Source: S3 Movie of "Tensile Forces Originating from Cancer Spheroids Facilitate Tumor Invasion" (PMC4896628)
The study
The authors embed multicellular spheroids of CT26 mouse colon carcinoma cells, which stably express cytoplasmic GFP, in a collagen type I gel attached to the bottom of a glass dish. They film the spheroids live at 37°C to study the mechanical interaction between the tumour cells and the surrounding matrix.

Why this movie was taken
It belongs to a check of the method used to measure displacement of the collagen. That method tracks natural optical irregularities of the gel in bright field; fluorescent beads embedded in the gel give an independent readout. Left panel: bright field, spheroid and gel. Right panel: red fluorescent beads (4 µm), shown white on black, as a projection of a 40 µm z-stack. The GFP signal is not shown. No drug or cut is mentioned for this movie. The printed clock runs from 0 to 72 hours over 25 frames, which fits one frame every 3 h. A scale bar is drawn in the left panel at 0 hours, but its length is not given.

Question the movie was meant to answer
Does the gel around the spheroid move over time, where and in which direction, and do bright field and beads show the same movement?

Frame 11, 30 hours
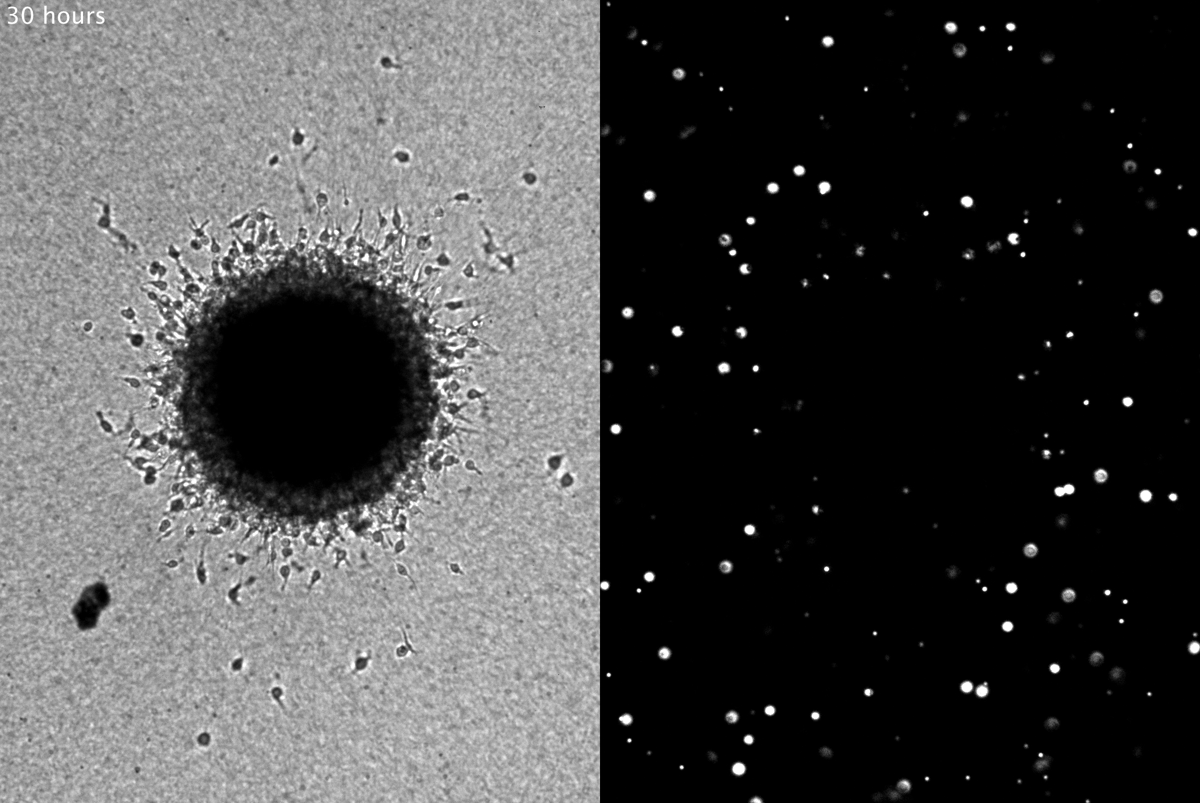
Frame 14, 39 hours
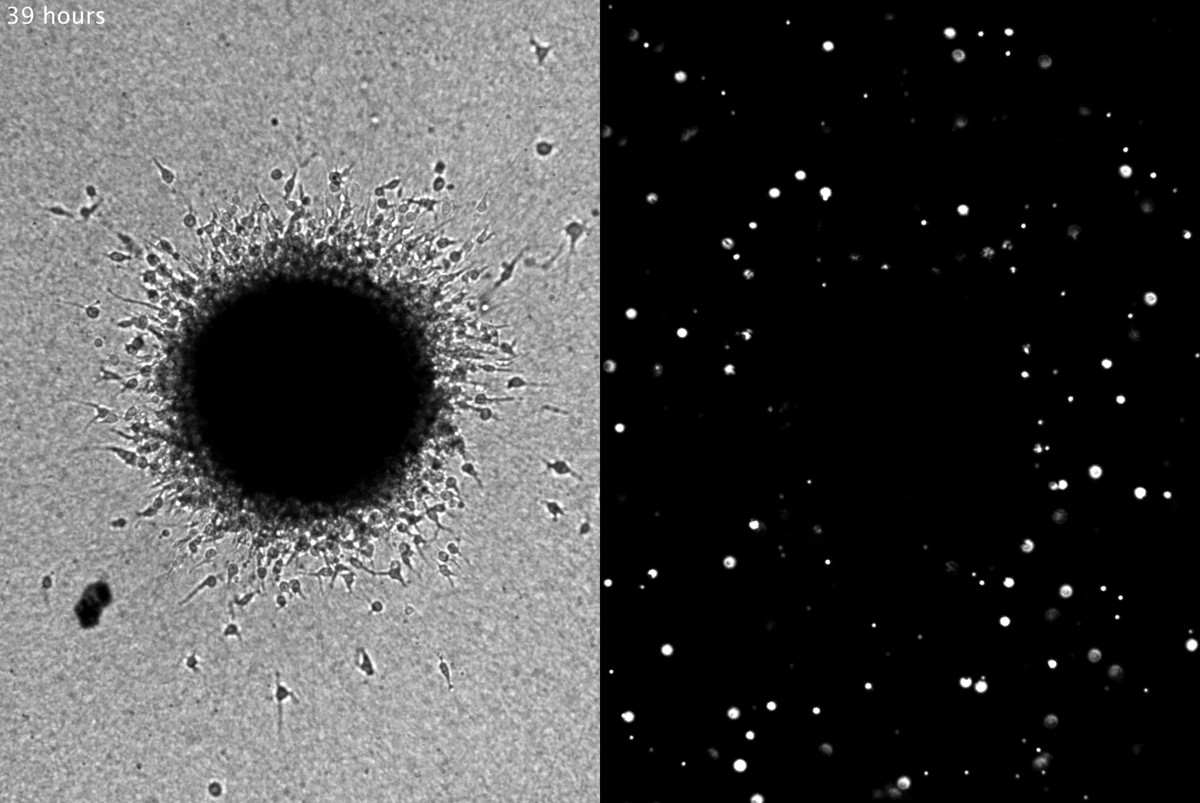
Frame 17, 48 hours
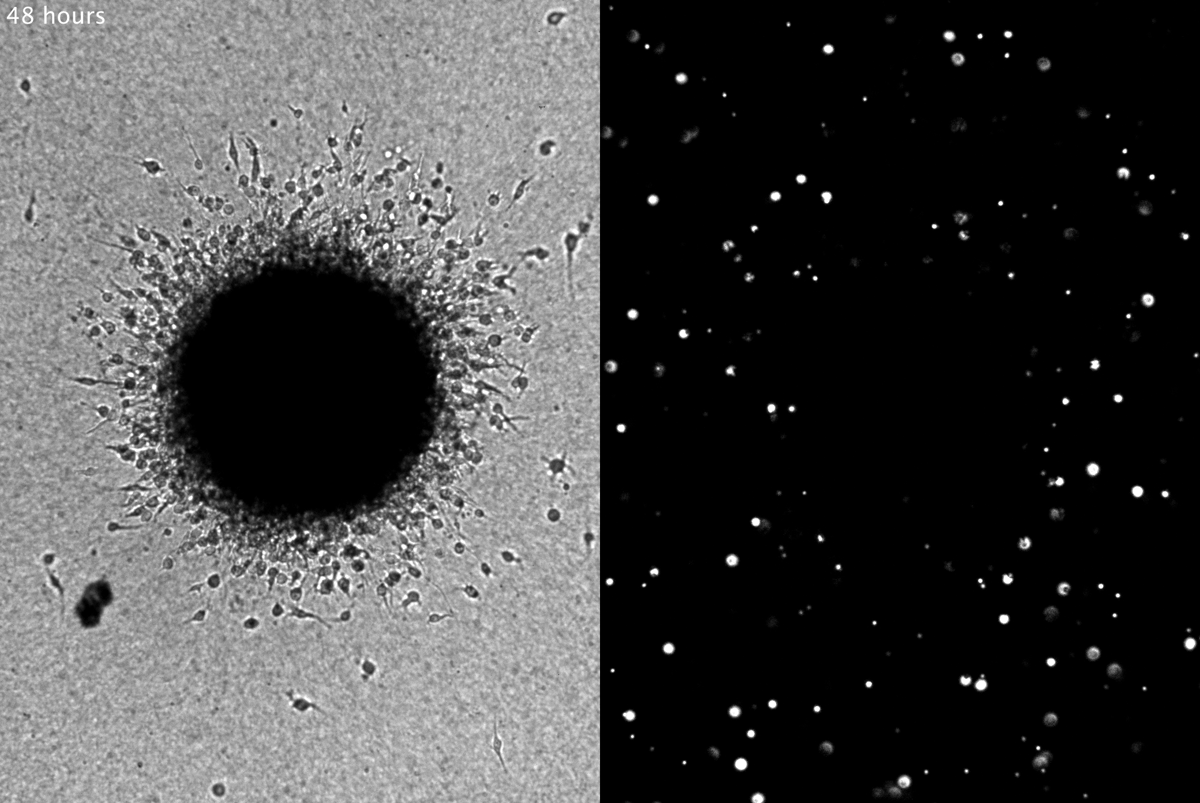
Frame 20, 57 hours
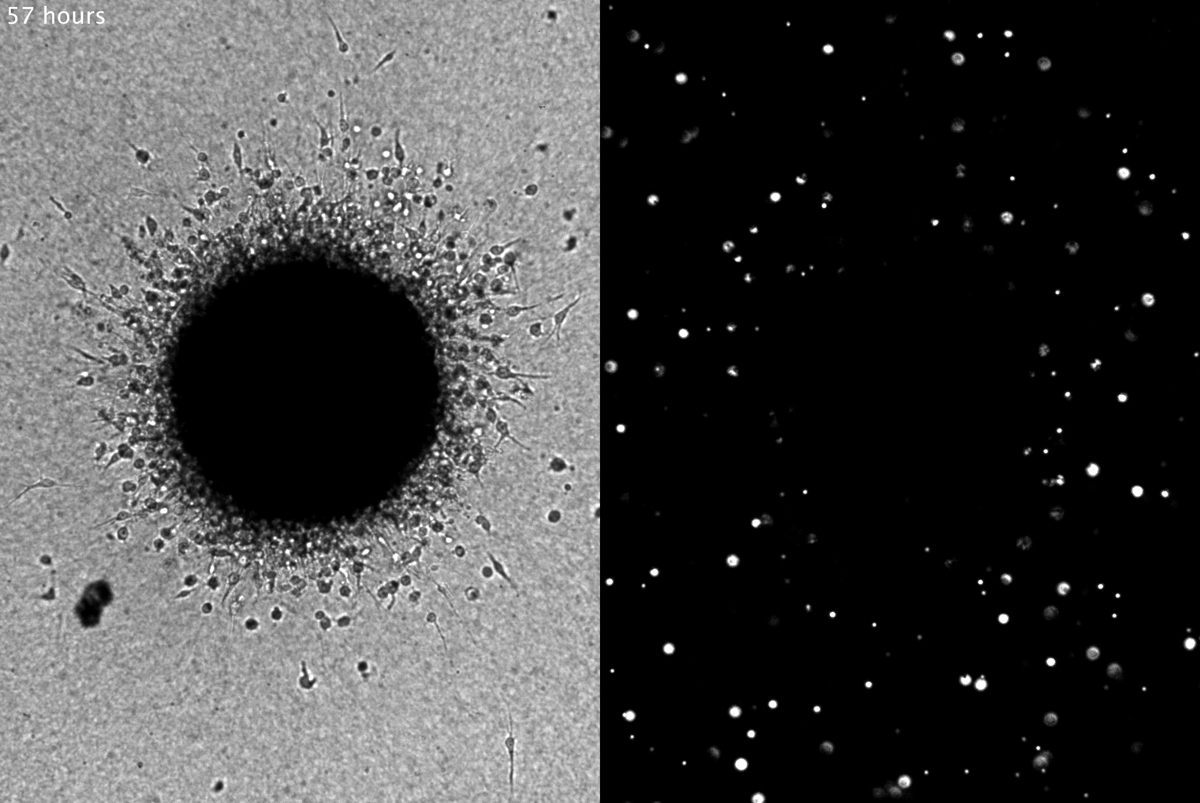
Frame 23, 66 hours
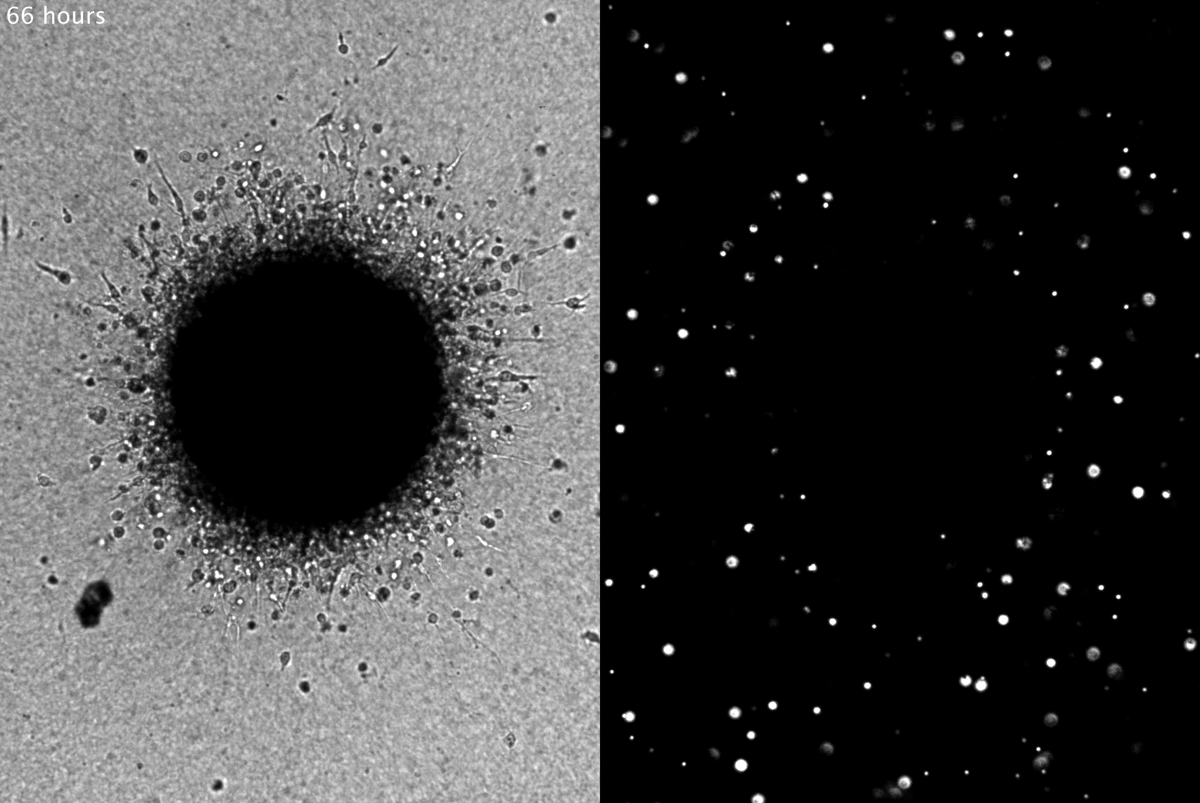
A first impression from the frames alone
Opposed movements imply a hidden shell where collagen is compressed, folded or degraded. From about 30 h several beads at the crown base move outward while beads beyond the crown move inward. If both are fixed in matrix, the collagen between them must converge, so it is densified, pushed out of the plane or removed by proteases. The alternative is that inner beads are no longer held by collagen and are carried by cells. Either case marks a boundary between gel under traction and a remodelled zone, which neither readout resolves because texture tracking fails among cells and beads dim there.

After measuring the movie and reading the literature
Growing tumour ball squeezes collagen it pulls in
For about half a day or more, markers at the rim of a growing tumour ball move outward while the gel farther out is pulled inward, and the paper's labelled-collagen film shows the resulting build-up of collagen at the surface, which the authors already report.

The first reader saw beads at the crown base moving outward while gel beyond moved inward, and inferred a hidden shell of compressed, folded or degraded collagen. The motion is real for part of the stated time. Compression is supported in another movie and is already in the paper. Folding and degradation are untested.

What failed comes first. I tried to follow beads from the gel to the edge of the mass and out again. Of 10 beads that arrived near the edge, none could be followed through a clear reversal there; most are lost at their innermost point. So S3 cannot show that its outward-moving beads are still held by collagen. They also lag the advancing edge and lie at or inside its outline, so some may be among cells or above or below the mass.

The opposed motion itself stands. At 30-39 h, 6 of 6 beads at the edge moved outward, while 10 of 11 beads at 15-50 pixels and 70 of 70 at 50-200 pixels moved inward. Inward motion on all four sides excludes drift. But it began before 30 h, and by frames 18-21 only 7 of 77 outer beads still moved inward; in frames 22-25, 52 of 78 moved outward. The stated range to frame 25 is therefore wrong.

S2 tests the inference with labelled collagen in a different spheroid. In 8 of 10 testable sectors inner collagen moved outward while outer collagen moved inward; in the other two the inner collagen was almost still. The ring became brighter in 12 of 12 sectors and the outer gel dimmer in 10 of 10, with a steady panel mean. This is what squeezing collagen from both sides should give. However, S2 is a projection in which the ring sits inside the cell outline, it ends at 24 h, and no movie changes growth, traction or proteolysis, so the causes remain inferred.

The paper states that collagen near the surface is pushed outward by growth and pulled inward 30 micrometres away, creating a compression zone. Fig 2C plots it, Fig 2A shows the ring and Fig 5D sketches it. A glioblastoma study reports similar opposed motion; a study of other spheroids saw no outward motion.

The shell is thus neither hidden nor new. What remains is a small late outward creep of outer gel in one spheroid, absent from the paper's speed curves, with drift or swelling not fully excluded.

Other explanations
Inner S3 beads are no longer held by collagen and are carried by or trapped among cells: about 30% for the six beads. For: they lie at or inside the outline, lag the edge, and none was tracked in from the gel. Against: collagen itself moves outward in S2. The movie alone cannot decide.
Depth change or projection over a growing sphere: about 35% as an important contributor, in both S3 (40 um projection) and S2 (100 um projection). It cannot easily give brighter collagen in 12 of 12 sectors, though collagen moving into the imaged slab could.
Proteolysis: not tested in any movie; S2 ring gains signal, against net local loss in the first 24 h.
Drift, zoom, mislinking: rejected for frames 11-14.

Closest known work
PMC4896628 (source, opened): the same push-pull and condensation, in labelled collagen to 24 h. Left as new: only the bead counts by edge distance and the timing of the end of opposition in S3.
PMC11069407 (passages opened): expanding drug-treated glioblastoma spheroids with bead accumulation and outward bead motion at the surface and inward far gel; differs in cell type, drug and time scale.
PMC7192581 (passages opened): cites the CT26 result; no outward matrix deformation in any of its own spheroids, which differs.
PMC6868165 and PMC11244807 (abstract openings only): collagen densification by compression, or by contraction in a model.

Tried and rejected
Following single beads through reversal at the edge failed: 0 of 10, so the kymograph impression of beads turning round, which could join different beads, is not used as evidence of that. First edge-distance run crashed and was rerun. Collagen-hole segmentation in S2 mostly failed; profiles and sectors were used. Bleaching as the cause of outer dimming in S2 is unlikely because the panel mean is steady. Drift and zoom rejected. Protease role and 3D motion cannot be tested.

